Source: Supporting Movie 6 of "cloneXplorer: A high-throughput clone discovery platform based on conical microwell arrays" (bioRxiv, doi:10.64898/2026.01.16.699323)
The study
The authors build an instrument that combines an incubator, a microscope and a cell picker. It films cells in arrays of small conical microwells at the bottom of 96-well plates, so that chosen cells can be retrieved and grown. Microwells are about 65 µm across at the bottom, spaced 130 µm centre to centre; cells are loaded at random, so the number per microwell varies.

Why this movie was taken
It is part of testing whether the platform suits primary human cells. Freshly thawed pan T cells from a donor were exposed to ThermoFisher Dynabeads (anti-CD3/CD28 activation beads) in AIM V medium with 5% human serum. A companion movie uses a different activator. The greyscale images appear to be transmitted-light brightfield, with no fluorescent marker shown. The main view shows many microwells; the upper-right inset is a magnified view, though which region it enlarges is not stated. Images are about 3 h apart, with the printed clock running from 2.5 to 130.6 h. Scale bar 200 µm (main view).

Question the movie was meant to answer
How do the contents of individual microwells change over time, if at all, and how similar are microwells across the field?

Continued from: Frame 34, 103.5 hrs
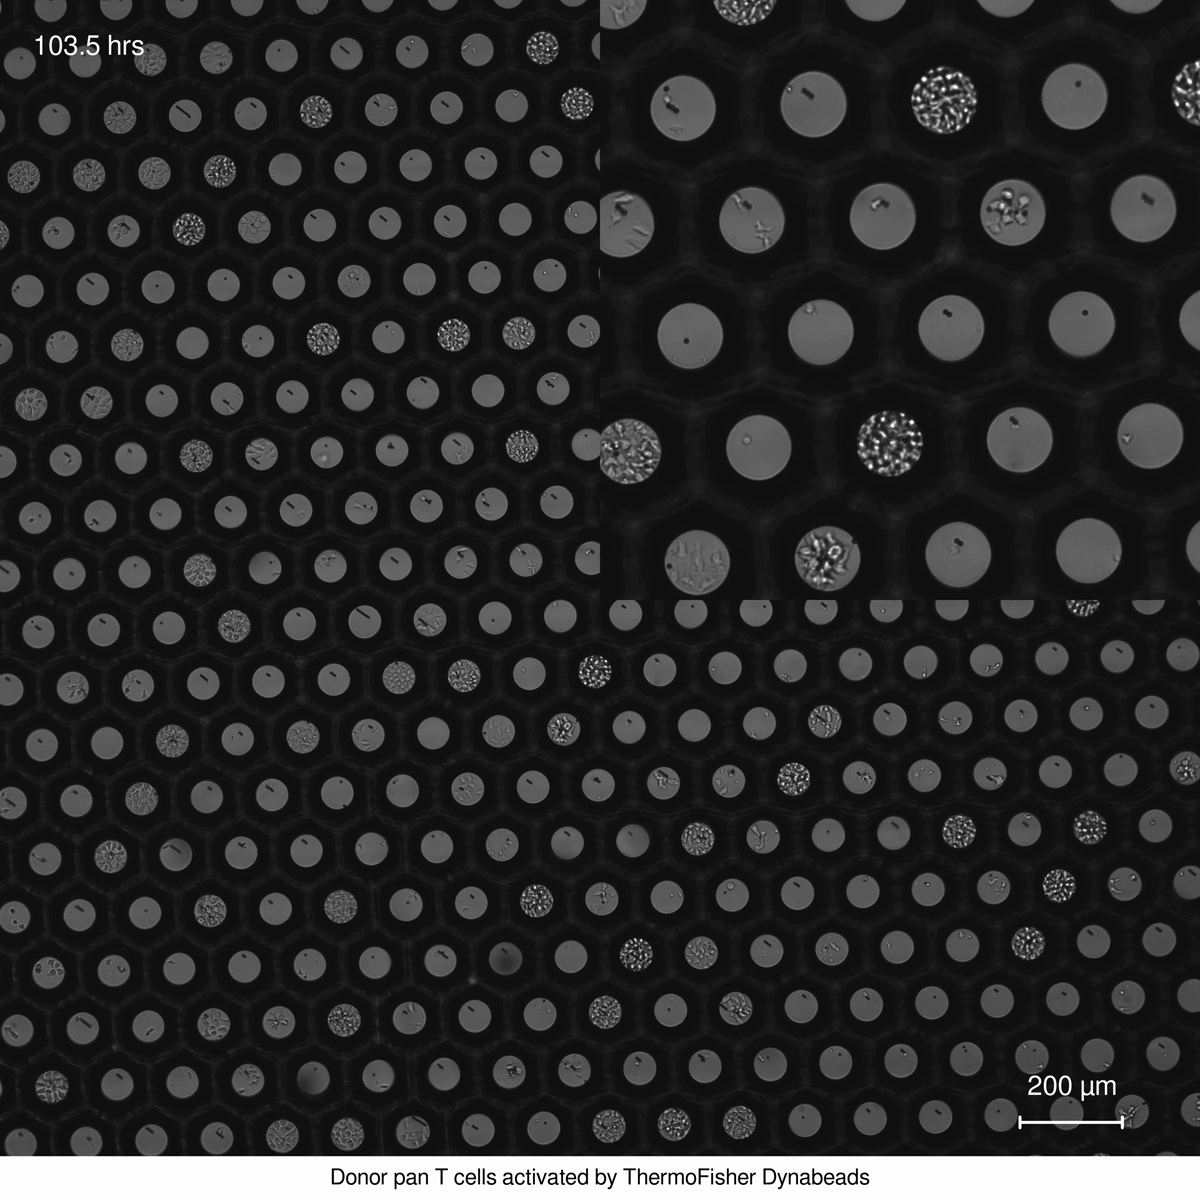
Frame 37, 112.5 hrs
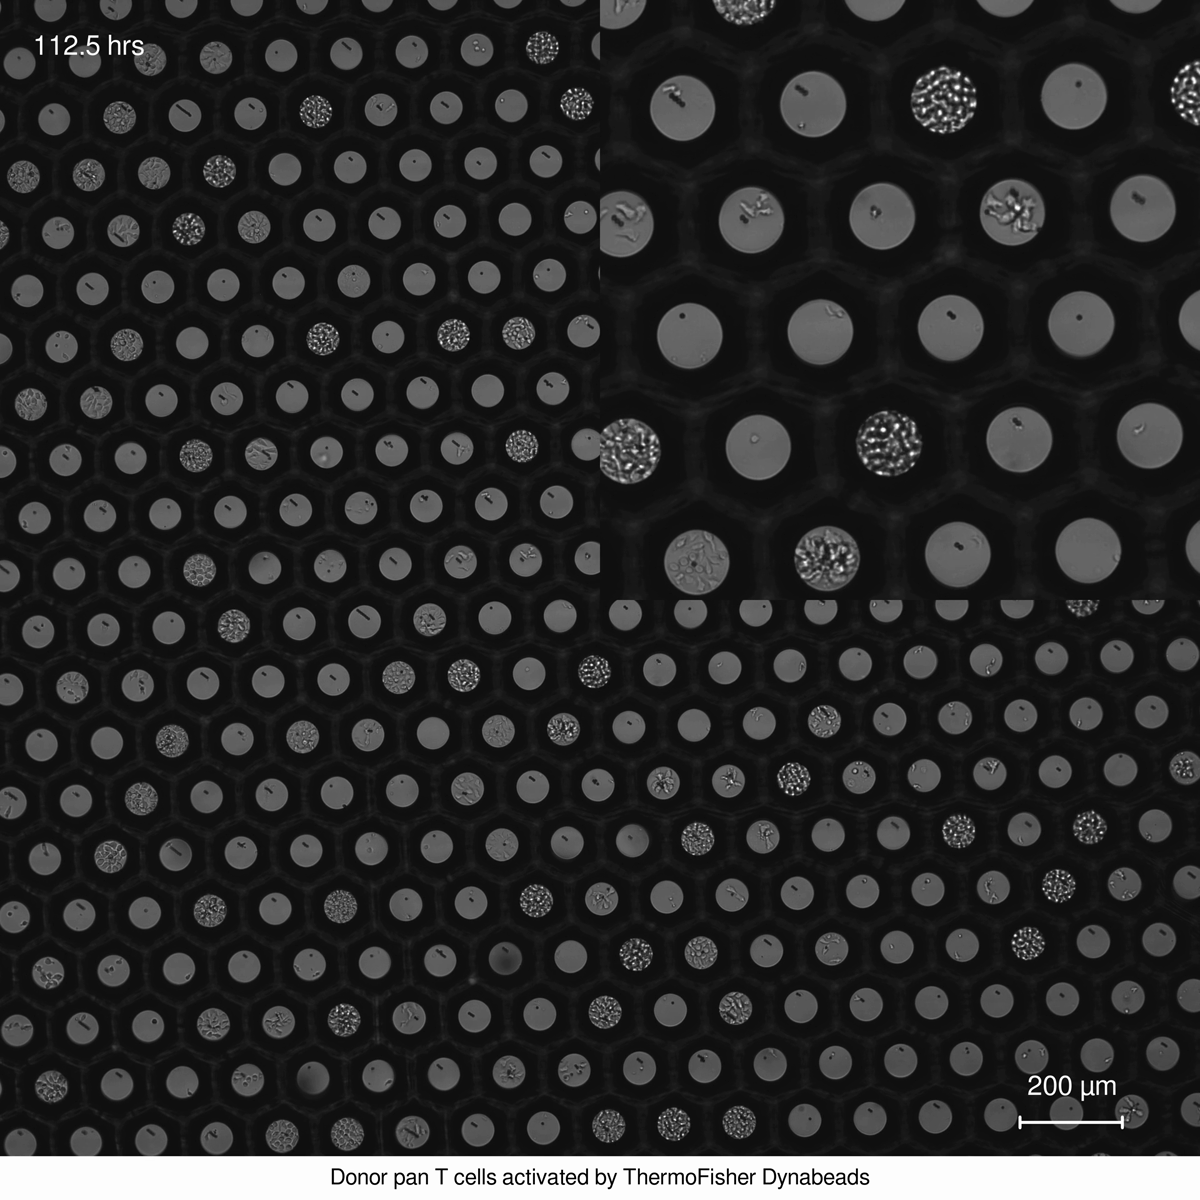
The later T-cell clones are now filling their microwells, while small groups of T cells nearby barely grow. In the rosette well, the stretched cells have become roughly fifteen to twenty compact blasts by 112.5 h, too many for spreading alone, so division has probably continued. The crowded well at the magnified view's edge now looks as tightly packed as the first blast clone; piled, rounder cells refract more light. The thin-cell clone holds perhaps ten or more, and one cell rounds at 109.5 h, possibly before mitosis. Around other beads, perhaps six to eight cells regroup into a rosette.

Among non-expanding cells, one stretches away from its beads at 106.5 h and clasps them again by 109.5 h. The cell that had returned to its beads leaves for the wall again, so contact is intermittent and has not yet led to division. Both bead-free cells apparently remain single after four days, the crawler still travelling along its wall, consistent with survival without activation.

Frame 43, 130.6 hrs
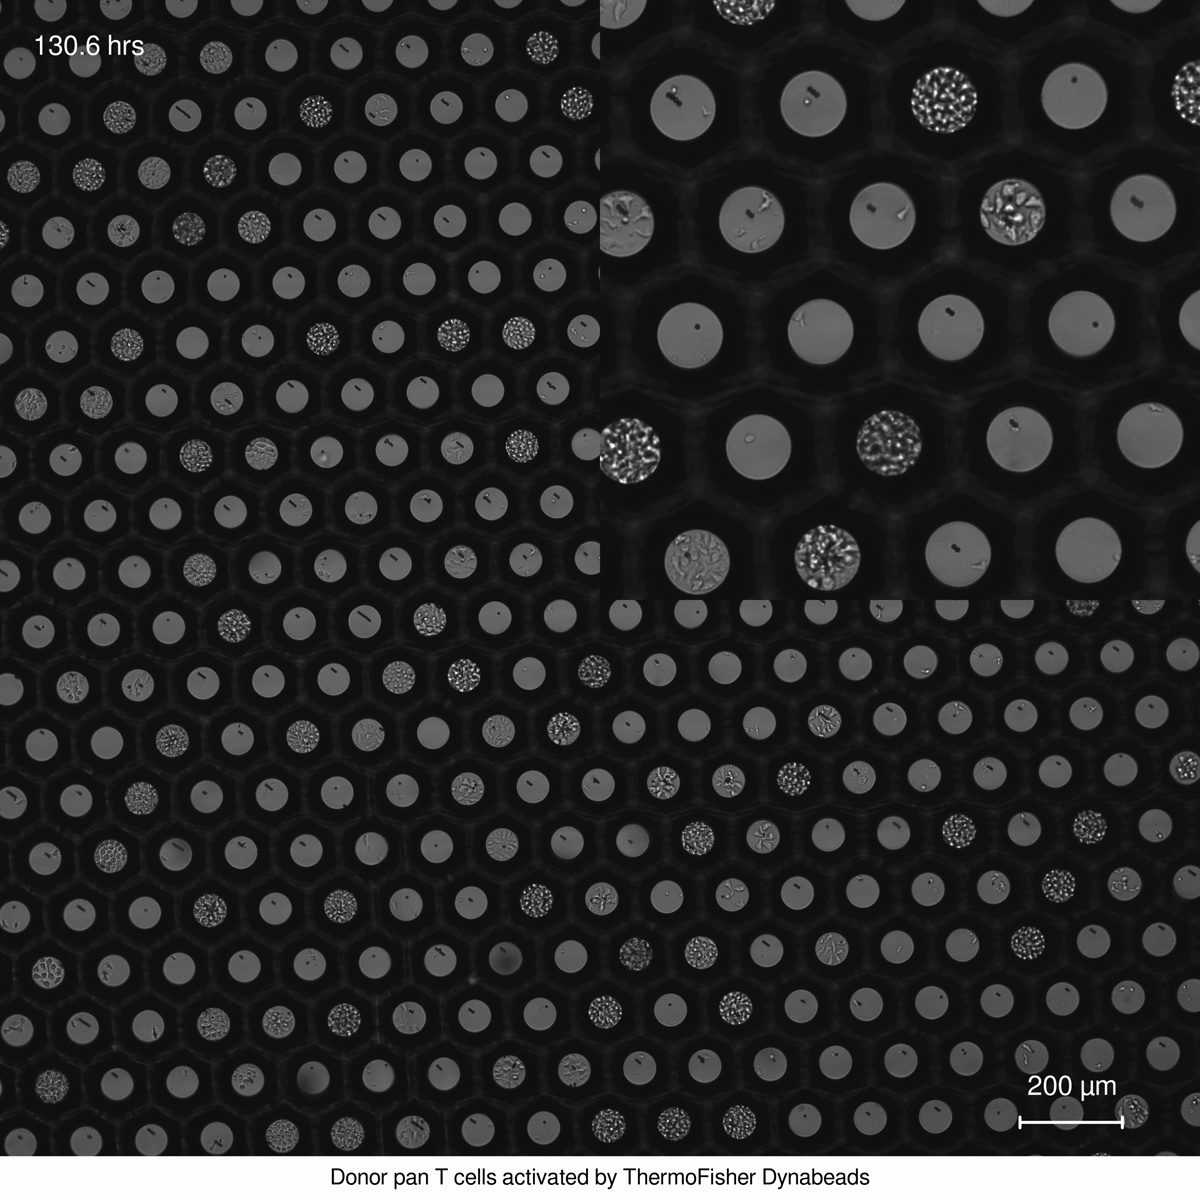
The T-cell array ends strongly divided: about a quarter of the wells in the main view are crowded, late clones are still expanding, and most wells hold few cells or none. The bead rosette of about six to nine cells stays gathered until 118.6 h, then opens into perhaps fifteen to twenty plump blasts, more than reshuffling would readily explain. The thin-cell clone also becomes denser, with a few dark-rimmed, refractile bodies that may be dying cells, and a late responder at the edge of the magnified view grows from a few cells to eight or more.

The first packed blast clone continues a gradual darkening that had begun by about 84 h, when it passed roughly 90% of the light of cell-free wells; it now passes about 70%, and its contrast falls from about 121 h. Other early-filled wells darken too. Piled cells scattering more light, or stress and death as nutrients run short, could both cause this; brightfield cannot separate them.

The slow responder keeps only about three or four roaming cells. The cell that clasped its beads for some 100 h lets go by 118.6 h and roams, passing near them without clear contact or division. The bead-free cells survive as singles. Anti-CD3/CD28 access therefore appears helpful but not sufficient. In mouse CD8 T cells, a founder's CD28 and IL-2 receptor levels help set how far its clone expands (PMC5121331), and similar differences may act here.

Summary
Primary T cells read anti-CD3/CD28 beads as antigen plus costimulation. From other work, this drives growth, IL-2 signalling and repeated division. At 2.5 h, small resting cells share many microwells with beads. Through 35.7 h they mainly crawl and touch beads, sometimes pulling bead groups apart, with no sustained gain in number. Blast enlargement is clear by 41.7 h, and three magnified wells show probable first divisions by 44.7 h. The blast well then goes from two cells at 44.7 h to about eight at 65.7 h and eighteen at 74.7 h, a doubling every 9 to 10 h, and is too crowded to count by 83.7 h.

Other wells start about 20 h later. One has four or five plump cells at 98.8 h and perhaps fifteen to twenty at 130.6 h. In another, a bead-bound cell grows and splits by 65.7 h, but both daughters shrink to specks by 80.7 h and probably die. Growing groups alternate between bead-centred rosettes and dispersal. The oldest colony darkens gradually from about 84 h. Many bead-bearing wells, and three magnified wells with no bead in view, keep only one or a few cells, so bead presence does not ensure growth.

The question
Microwell contents change strongly, but unevenly. In the main view, judged by texture, no well is crowded at 47.7 h, about 7% are at 71.7 h, 14% at 83.7 h and 26% at 130.6 h, while about 60% still look nearly empty at the end. The companion movie with the other activator, where no beads are seen, is similarly uneven, so patchy bead access is unlikely to be the whole cause. The movie answers clearly that contents change and that wells differ. It answers only partly why: starting cell and bead numbers vary, subsets and activation are unlabelled, and 3 h sampling misses cleavage. Colonies founded by several cells need not be clones. The inset enlarges wells also present in the main view, so it adds no independent wells.

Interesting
1. One colony stays thin and spread from its first divisions to 130.6 h while its neighbour's cells are plump and refractile. This could be a subset or differentiation state inherited within the colony, but focus or adhesion could also explain it. I am moderately sure of the difference, unsure of the cause. Retrieve both, then stain CD4, CD8 and memory markers or sequence RNA.

2. Two single cells stay with their beads for most of the first 84 h and about 115 h, then roam, and neither divides by 130.6 h. Contact this long makes too brief a signal unlikely; a weak signal or a hyporesponsive cell fits better. A third bead-bound cell divides once and its daughters probably die. Calcium or NFAT imaging, CD69/CD25 staining, a caspase reporter and added IL-2 would separate these fates.

3. The first packed colony, and other early-filled wells, lose transmitted light steadily, the first falling to about 70% of cell-free wells. Stress, nutrient loss or death is possible, but so is scattering by piled cells. The slow onset during filling fits piling, at least at first. Confidence in any other biological cause is low. A viability dye, caspase reporter and medium exchange would test it.

